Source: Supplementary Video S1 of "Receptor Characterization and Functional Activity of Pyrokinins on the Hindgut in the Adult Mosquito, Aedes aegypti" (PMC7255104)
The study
The authors characterise two pyrokinin receptors of the yellow fever mosquito, map where their transcripts occur in adult organs, and test what pyrokinin peptides do on the hindgut.

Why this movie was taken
It is a sample recording from the ileum (anterior hindgut) motility assay. The gut of a 4-day-old adult female (Liverpool strain) was dissected, pinned through the midgut and rectum so the ileum could move freely in saline, and filmed through a dissecting microscope. There is no fluorescent marker; the image is greyscale, single panel. The assay has 2-min recordings of baseline saline, added saline (vehicle control), 1 µM RhoprPK2b (a Rhodnius prolixus pyrokinin-2 used in place of the mosquito's own), and 1 µM 5-HT (serotonin, comparison compound) with RhoprPK2b still present. Printed labels name the condition (e.g. "Baseline", "5-HT + RhoprPK2"). Playback is at 300% speed; no clock or scale bar is visible in the two frames checked.

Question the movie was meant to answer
Does ileum contractile activity differ between saline, RhoprPK2b and 5-HT with RhoprPK2b, and if so how?

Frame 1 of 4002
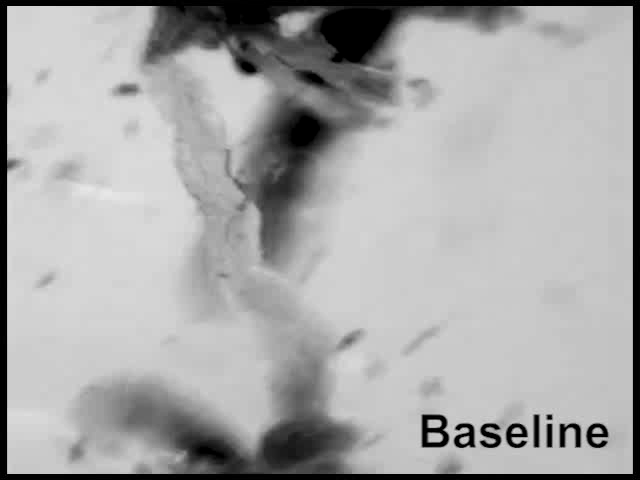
The mosquito ileum is the pale, translucent tube slung between two darker, anchored masses of tissue, presumably the midgut and rectal ends, though this frame does not show which is which. Its wall is a thin, cuticle-lined epithelium wrapped in visceral muscle. In life, contractions of that muscle mix primary urine from the Malpighian tubules with midgut waste and push them toward the rectum. Insect gut muscle can contract without input from the central nervous system, so a dissected ileum can keep moving in saline while neuropeptides and amines adjust its activity.

The experiment asks whether a pyrokinin, acting through G-protein-coupled receptors, changes that activity. Pyrokinins stimulate the hindgut in cockroaches, but this need not hold in a mosquito. Serotonin, which excites gut muscle in many insects, then tests whether the ileum can still respond with the peptide present.

Here the ileum is in baseline saline, with no added peptide or amine. Its midsection is bent, with a notched, dark-edged margin and a slight narrowing, which could be a local muscle contraction or merely a fold in a slack tube. One frame cannot separate these or give a contraction rate; the narrowing would have to relax, recur or travel.

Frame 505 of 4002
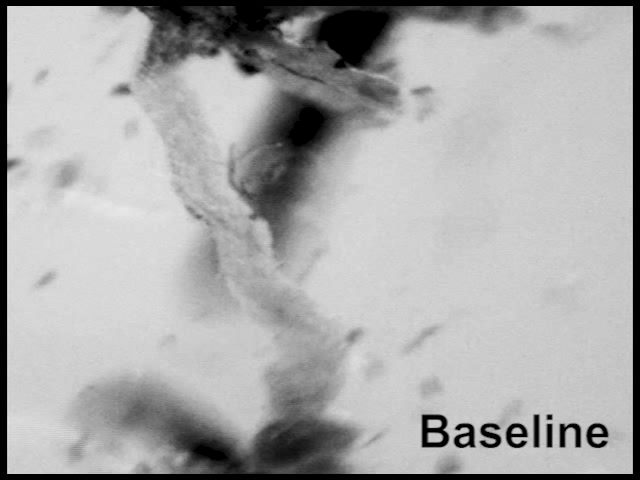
The ileum is contracting spontaneously and often in baseline saline, before any peptide or serotonin is added. In about sixty real seconds, if the four recordings are equally long, it leaves its slanted resting posture clearly six times, roughly 5–13 seconds apart, and returns each time to nearly the same bent shape, where it is now. This reversibility answers the earlier doubt: a slack tube would not repeatedly reshape itself between pinned ends.

Two forms recur. In one, the upper ileum broadens and bends. In the other, the upper stretch is narrow and straight while the lower stretch folds into a sharp kink. In the last contraction the first form passes into the second within about two seconds, as if upper muscle shortened and then lower muscle did. Larval Aedes hindgut has both longitudinal and circular muscle [PMC4726579]. Longitudinal shortening below probably pulls the upper stretch straight, although circular squeezing could also lengthen it. Such movements would mix the contents, but no net transport can be established. The drive is probably myogenic, or from nerve endings left on the gut.

One correction: part of the dark margin noted earlier seems to be a separate thin strand, possibly a trachea. Any drug effect must be judged against this ongoing activity.

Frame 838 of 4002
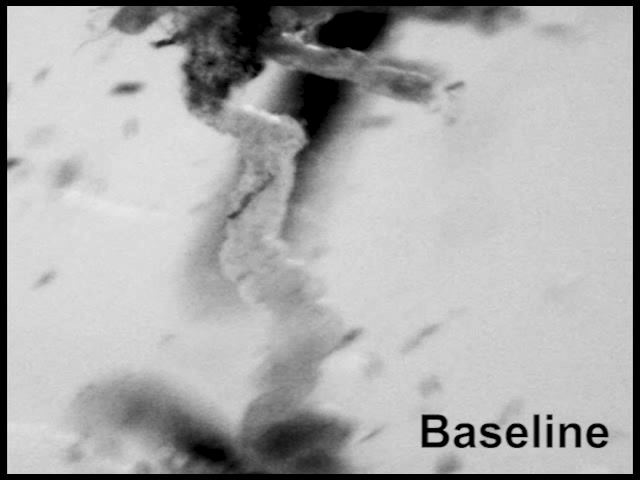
The gut is cycling between one resting posture and strong excursions, still in unmodified saline. After a brief partial twitch, the ileum twice left its slanted resting shape strongly and came back to it almost exactly, and a third strong excursion is now under way. They start about 14 real seconds apart, if the four recordings are equally long. In each, the dark tissue at its upper attachment moves toward the lower end. The ileum now bends almost at a right angle just below it, and its middle is scalloped. The thin strand swings from the margin onto the face of the tube, so the ileum also rolls or twists, and the strand is probably a trachea attached to its wall.

In the first two, the lower ileum folded into a kink about a second or two before the top bent into its shoulder. Longitudinal muscle probably shortens the ileum from below, pleating its wall, while elastic recoil as the muscle relaxes restores the resting shape. However, the sharp bend could also be buckling as neighbouring gut contracts and pushes. This weakens my earlier argument from reversibility: the ends are not fully fixed, so some ileal movement may be passive. Still, no constriction can be followed travelling along the tube.

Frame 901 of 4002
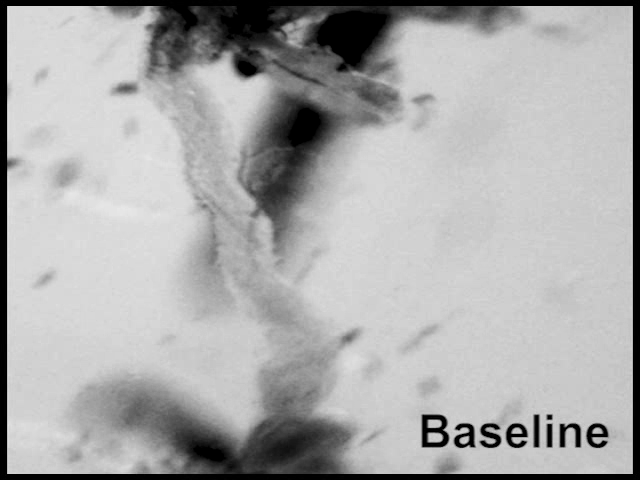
The ileum has ended its large excursion and re-extended, first quickly and then slowly. Within about the first third of the interval, the dark tissue at its upper attachment withdraws, the right-angle bend opens and the scalloped middle smooths into a nearly straight, slanted tube. Relaxing longitudinal muscle and elastic recoil would release pleats this way. However, the neighbouring tubular tissue shifts and tilts along with the attachment, so the gut above probably also pulls the ileum straight. This strengthens the case that part of the excursion is passive.

Afterwards the overall posture hardly changes, but the middle ileum slims and an oblique crease appears across it. Circular muscle may be tightening there while the rest is quiet, although a slight twist would look similar. The strand returns to the margin, where it seems to continue into a faint membrane beside the gut, consistent with a trachea or other attached tissue tethering the wall. The narrowing stays in place rather than travelling, so propulsion is still not shown.

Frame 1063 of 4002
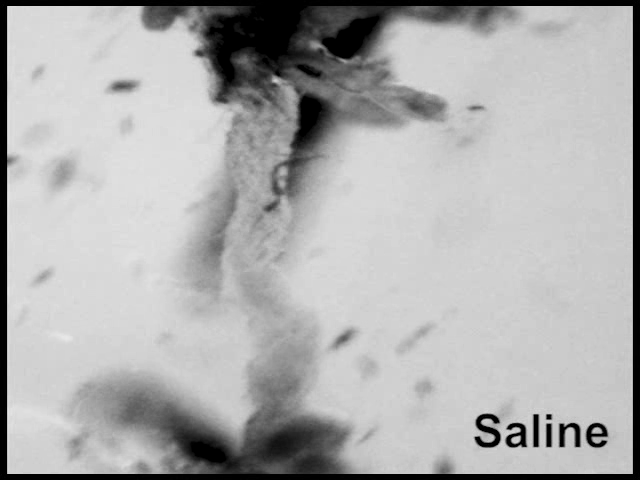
The ileum contracts again at the end of baseline and keeps the same kind of activity after saline is added, so the vehicle by itself does not silence it. In baseline it rests slanted. The wall then changes shape at and below the crease while the upper attachment is still nearly in place, and only afterwards does the attachment swing quickly and the strand cross the tube's face. That order suggests local ileal muscle can act before the neighbouring gut pulls, though later movement may still be passive.

The saline recording opens with the upper ileum more upright and the lower end kinked and rounded. Because the recordings are joined here, this posture cannot be called a saline effect. After a quiet stretch, the attachment shifts sideways, the upper ileum broadens, the kink partly opens and the strand returns to the face. Longitudinal shortening with rolling probably explains this. One saline excursion cannot establish a rate, and no constriction is seen travelling.

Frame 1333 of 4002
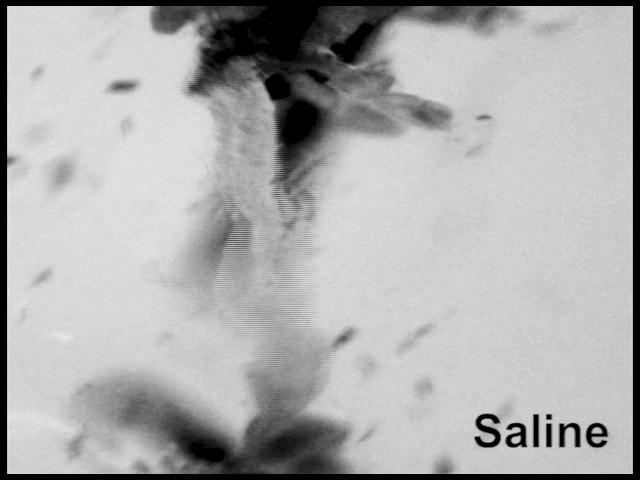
The ileum goes on alternating between strong contraction and rest in saline, so the vehicle leaves its spontaneous activity in place. The contraction that had begun in the upper ileum passes downward: the upper attachment descends and the lower ileum folds into a sharp, pleated kink, which persists while the upper part re-extends. The kink then partly opens, and the whole tube holds almost the same posture for about sixteen real seconds, if the four recordings are equally long. Muscle relaxation with elastic recoil would explain this reset.

Movement resumes in two stages. The upper ileum first jerks partly upright and stays nearly there for about six seconds; then the middle sweeps sideways. Interlace stripes, which mark fast motion, are strongest in the middle, weaker at the upper attachment and nearly absent at the lower end. This favours local ileal muscle acting, although tension released or applied from above could whip a slack tube similarly. The strand now shows fine branches, which strengthens its reading as a trachea. No ring constriction travels along the wall, so propulsion remains unshown.

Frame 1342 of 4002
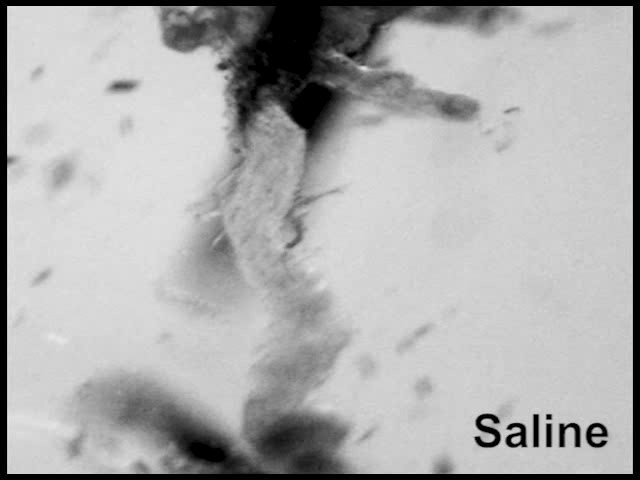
The sweep that had just begun develops into a full shortening of the ileum, in two steps. First, and very quickly, the middle drops toward the lower end, which folds into pleats and bulges to one side while the upper attachment hardly moves. The attachment then descends and shifts sideways, although the strand and pleats stay almost in place, so the stretch between attachment and strand becomes shorter and broader.

Longitudinal muscle shortening a fluid-filled tube would broaden it this way, and the order again suggests that the lower and middle ileum contract before the upper end is drawn in. Gut above could instead be pushing the slack tube down, and tilt could exaggerate the shortening. The whole movement takes about one real second if the four recordings are equally long. It spreads as successive folding and shortening, not a travelling constriction, so it could mix contents but does not demonstrate propulsion.

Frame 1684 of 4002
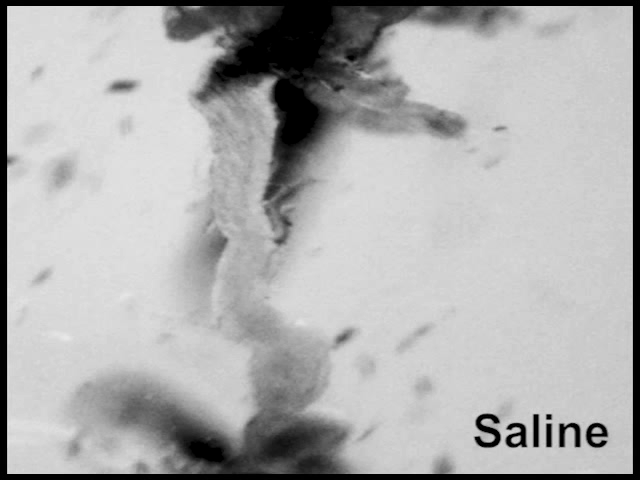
The ileum completes its contraction, rests, goes through a second full contraction and is now starting to move again, all in saline, so the vehicle leaves spontaneous activity intact. In the first release the lower ileum straightens while the upper part is still folded; the attachment then withdraws, and the tube rests upright for about eight real seconds, if the four recordings are equally long.

The second contraction starts about 17 seconds after the first and runs the other way. The upper ileum shortens into a collar with the strand drawn upward and the lower part stretched. Within a second or two the upper part re-extends to its full length while the lower ileum folds into a dark, pointed pleat. Longitudinal muscle probably shortens first above and then below. Contractions can therefore pass along the ileum in either direction, as folding rather than a ring constriction, which suits mixing more obviously than propulsion.

The relaxed tube then leans outward and finally stands upright, with a rounded swelling at its lower end. That swelling could be fluid held between two tightened zones, or a kink seen nearly end-on. The dark bar beside the ileum stays fixed while the tube covers and uncovers it; it is probably a pin or its shadow, so the width of that gap is a poor measure of contraction.

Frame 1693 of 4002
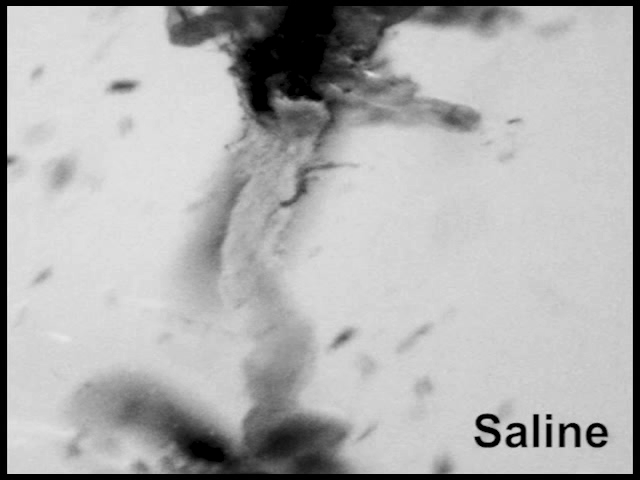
The upper ileum now shortens rapidly in saline. First the attachment swings sideways, the top of the tube bends into a rounded shoulder and the strand starts to rise, while the lower swelling keeps its place. The attachment then descends as the strand rises further, so the stretch between them shortens from both ends and its top folds into a collar. Gut pushing from above should drive the strand down, so this favours active longitudinal muscle in the upper ileum, although rolling or tilt could exaggerate the shortening.

The lower ileum lengthens and slims as the upper part draws it upward, and its swelling becomes an elongated bend. That weakens the earlier reading of fluid held between two circular constrictions; a kink pulled open fits better, though some fluid may also shift upward. Like the last contraction, but unlike the one before it, this one appears to start at the upper end, so spontaneous activity probably has no fixed starting site. Fluid transport remains unshown.

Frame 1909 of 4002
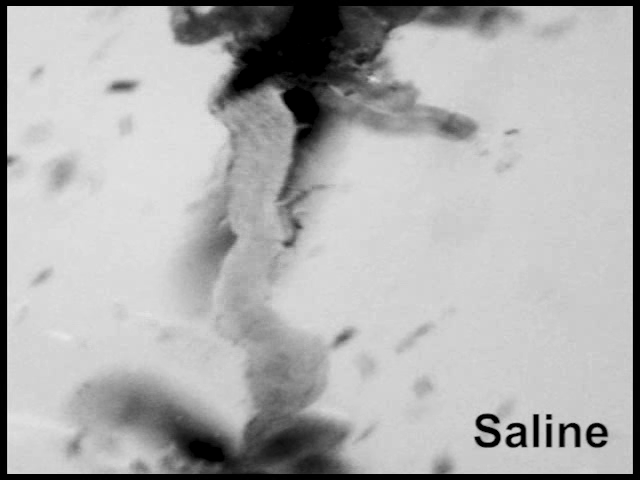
The ileum finishes its contraction from the top down, relaxes, rests, then starts moving again, still in saline. The upper ileum re-extends first: the attachment withdraws and the strand descends, so the stretch between them lengthens as longitudinal muscle lets go and the wall recoils. As it lengthens, the lower ileum folds into a dark, pointed pleat and holds it for about two real seconds, if the four recordings are equally long. Lower muscle is probably contracting in its turn, as in the previous cycle, although slack handed down from above could also buckle it. The pleat then opens and rounds into a swelling again, which supports the kink reading over trapped fluid.

The upper ileum bows outward and stays there almost unchanged for about thirteen seconds, so activity comes in bouts separated by rest. It then swings back upright, with a notch in its margin near the strand, while the lower swelling barely moves. Muscle in the upper part is probably acting alone, though a pull from above could do this; the notch may be circular tightening or just a bend. The strand's branches look pale over the dark bar and dark over the bright background, as light-scattering, air-filled tracheae could.

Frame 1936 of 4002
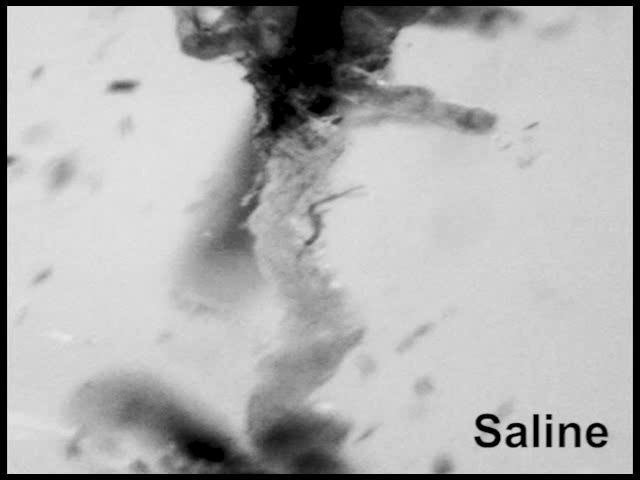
The ileum turns the upright swing that had just begun into a contraction of almost its whole length, still in saline. The upper part acts first: its attachment swings back and descends while the strand rises, so the stretch between them shortens from both ends and the lower swelling is drawn slimmer. The lower ileum then folds into an oblique, pointed pleat, and the strand sinks again. Muscle acting alone in the upper part, as I suggested earlier, was therefore only the opening phase.

The wall of the upper ileum changes from smooth to finely wrinkled, with a ragged margin. Shortening longitudinal muscle would gather the cuticle-lined epithelium into such folds, whereas simple bending would crease mainly one side; a push from above could also crumple it.

Most of this takes under two real seconds, if the four recordings are equally long. The ileum then stays shortened, sinking slowly toward its lower end. Shortening spreads downward, but no ring constriction or moving contents can be followed, so propulsion remains unshown.

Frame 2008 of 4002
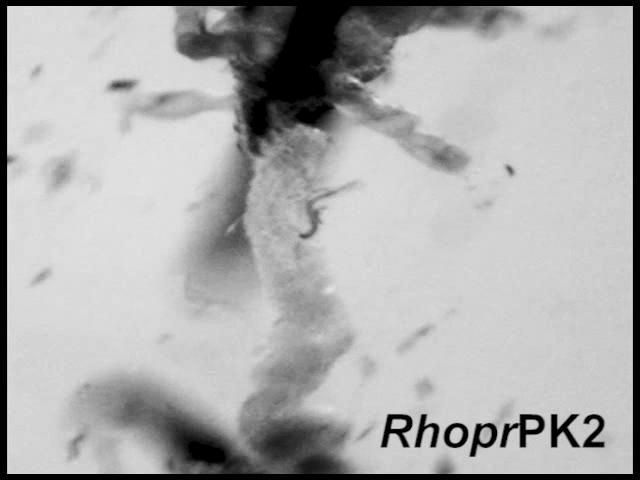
The ileum ends the saline recording by releasing its sustained contraction, so it is still active when saline gives way to RhoprPK2b. At first the upper wall only smooths a little. The tube then bows sideways within about a second and a half, the strand goes with it, and the lower pleat opens into a wider pouch. Relaxing longitudinal muscle and elastic recoil would do this, though a pull from above could too. The bowed posture then holds for roughly four real seconds, if the recordings are equally long.

Five full contractions occurred in the saline recording, starting about 17–35 seconds apart, whereas baseline contractions mostly came 5–18 seconds apart. The ileum had therefore slowed before any peptide was added.

With RhoprPK2b present, the ileum opens in nearly its earlier shortened posture, pleat included. This follows a join between recordings, so it shows no peptide effect; the test is whether bouts continue. A second slender tube now shows beside the upper mass, opposite the one visible since baseline. They may be cut Malpighian tubules, which would make this the midgut end.

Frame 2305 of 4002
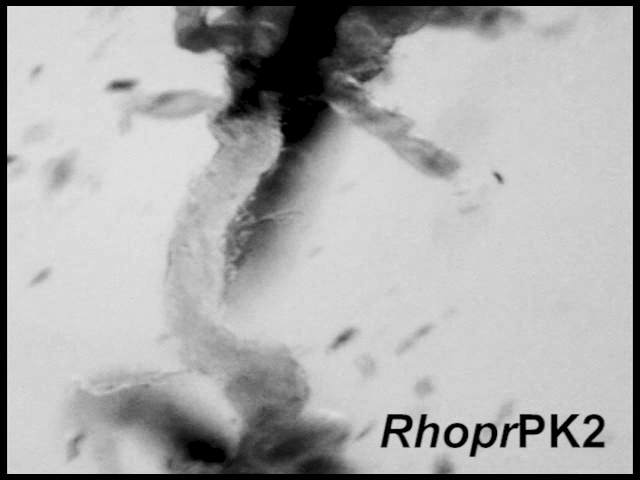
The ileum relaxes early in RhoprPK2b and then becomes unusually quiet, the first sign in this movie that the peptide may suppress contractions. Within about six real seconds, if the four recordings are equally long, the upper attachment withdraws, the shortened tube bows outward and the lower pleat opens into a rounded bend. Relaxing longitudinal muscle and elastic recoil would produce this.

For nearly thirty seconds afterwards, the ileum keeps almost the same posture, bowing outward only slightly more, as a wall slowly losing tension might. Near its lower end, a thin filament, probably a trachea or tethering membrane, drifts and settles over neighbouring tissue.

This is about twice the longest rests in saline, which lasted about 13–16 seconds, and those were already longer than the baseline ones. Pyrokinin receptors on the muscle, or on nerve endings left in the gut, might be lowering its excitability. However, a slowing that began before the peptide, a long natural rest or fatigue could look the same. Serotonin should show whether this muscle can still contract.

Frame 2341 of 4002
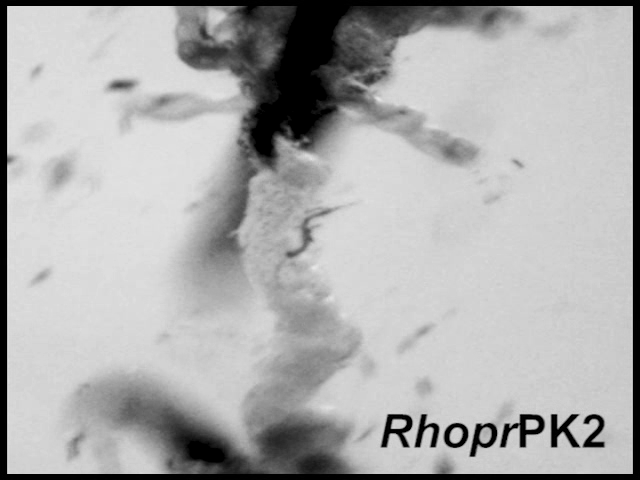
The ileum breaks its long quiet with a strong contraction while RhoprPK2b is present, so the peptide has not blocked its muscle or its spontaneous drive. The lower and middle ileum act first: within less than a real second, if the four recordings are equally long, the bow straightens sideways and the rounded bend below becomes an oblique, pointed fold, while the upper attachment barely moves. The attachment then descends and shifts sideways, the upper wall roughens into fine wrinkles with a collar at the top, and the strand rolls onto the tube's face. Longitudinal muscle gathering the cuticle-lined wall would do this, though a late push from the gut above may add to it.

The shape resembles contractions in saline, but only one of the five there also began below; the other four began at the top. My suggestion of suppression is weakened to, at most, longer rests between otherwise strong contractions, and one long rest cannot establish even that. Shortening again spreads upward without a visible ring constriction, so propulsion remains unshown.

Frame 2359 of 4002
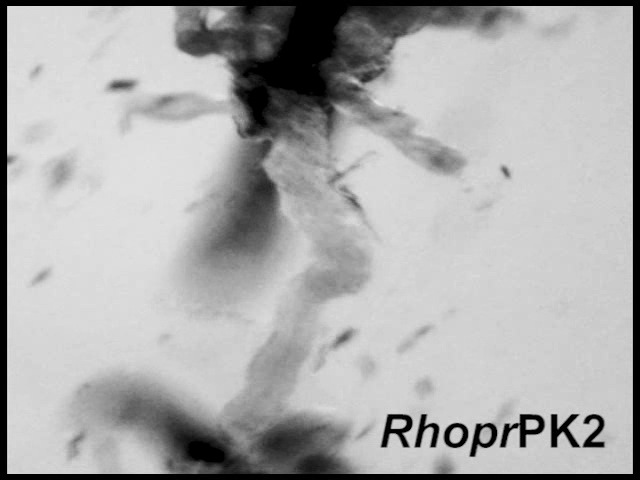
The ileum releases its RhoprPK2b-period contraction quickly, so the peptide neither locks the muscle short nor prevents its reset. For a few tenths of a real second, if the four recordings are equally long, only the wrinkles soften slightly. The upper attachment then withdraws and the middle sweeps sideways, within about two seconds in all. The upper wall smooths and slims as the strand swings from the face to the margin, which fits relaxing longitudinal muscle, elastic recoil and rolling.

The lower ileum opens from its pointed fold into a long, slender, nearly straight tube below a rounded bend. It is probably being stretched upward rather than squeezed by circular muscle, and neighbouring gut shifts too, so a pull from above contributes. The bend now sits higher, but this may be a relocated kink rather than a travelling constriction, so propulsion remains unshown. This single release, faster than the sustained contraction in saline, cannot establish a peptide effect on contraction duration.

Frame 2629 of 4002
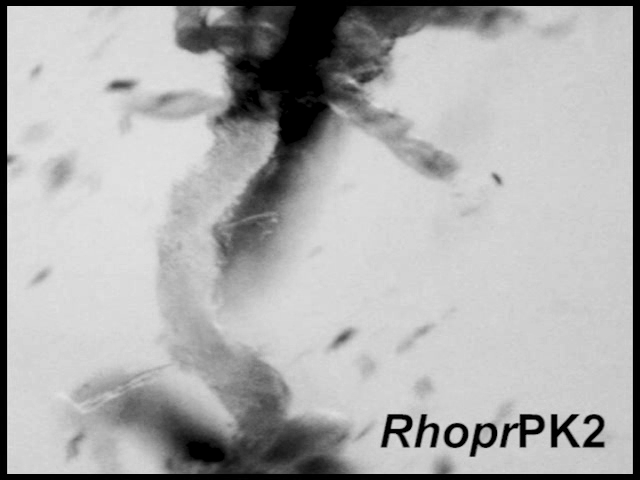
The ileum relaxes fully and enters a second long quiet period in RhoprPK2b, so the case for a peptide lengthening the rests between contractions grows somewhat stronger. Within about five real seconds, if the four recordings are equally long, the upper tube re-extends and the bend shifts down to the lower end. Its return there supports a relocated kink rather than a travelling constriction.

For roughly twenty seconds the ileum then only bows slowly outward, while its upper attachment barely moves and the lower fold opens. Fading longitudinal tone with passive creep of the wall would explain this. The filament near the lower end follows the bowing wall, so it is probably tethered there.

The quiet is not complete. About five seconds before the end of this stretch, the lower and middle ileum snaps outward within about two seconds and then settles partly back, while the upper attachment stays put. A brief local twitch would do this, although a fold in the slack tube popping open could look similar. Small movements therefore still occur with the peptide present.

Reduced excitability through pyrokinin receptors would fit, but fatigue or a natural rest remains possible. Serotonin is still the needed test of responsiveness.

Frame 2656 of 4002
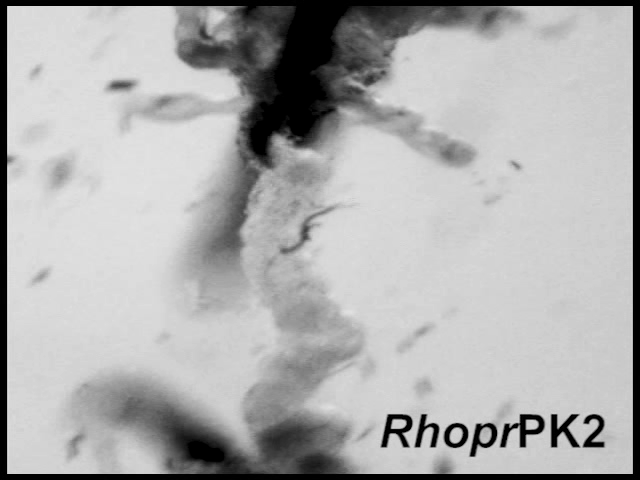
The ileum ends its second long rest in RhoprPK2b with another strong contraction, so its muscle and pacing remain functional with the peptide present. Within about half a real second, if the four recordings are equally long, the outward bow collapses and the lower ileum folds into an oblique kink, while the upper attachment barely moves. The attachment then descends in steps, the strand rolls onto the face, and the top of the tube forms a ragged collar. Longitudinal muscle recruited from below upward fits this order, as in the previous contraction, though gut above may add a late push.

The two contractions start about 39 seconds apart. Full contractions in saline started about 17–35 seconds apart and baseline ones mostly 5–18 seconds apart, so the rhythm is slower with the peptide than at any earlier time. That fits weak inhibition, but the slowing was already under way in saline, and one gap cannot separate the peptide from that trend. The small twitch shortly before this contraction also argues that minor movements are not abolished. No ring constriction travels, so propulsion remains unshown.

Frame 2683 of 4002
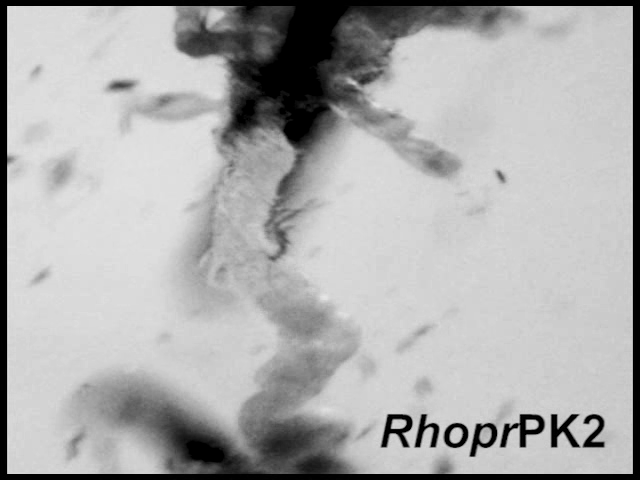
The ileum starts to relax in RhoprPK2b, with its upper part releasing before its lower part. For about the first real second, if the four recordings are equally long, it stays shortened. The strand then sinks while the top of the tube scarcely moves, so the stretch between them lengthens from below. Only afterwards does the attachment withdraw sideways, quickly, as the tube slims and the strand rolls toward the margin. Relaxing upper longitudinal muscle with elastic recoil fits this order, since lengthening begins before the strongest pull from above; the mass and its side tubes shift too, so that pull probably helps finish the movement.

The lower ileum keeps its pleated, oblique kink, whereas the previous peptide-period release drew it out into a slender tube. Its muscle may still be active, or the slack fold may simply not have been pulled open. Release thus varies between cycles, which makes the duration or form of one cycle poor evidence for a peptide effect. No constriction travels.

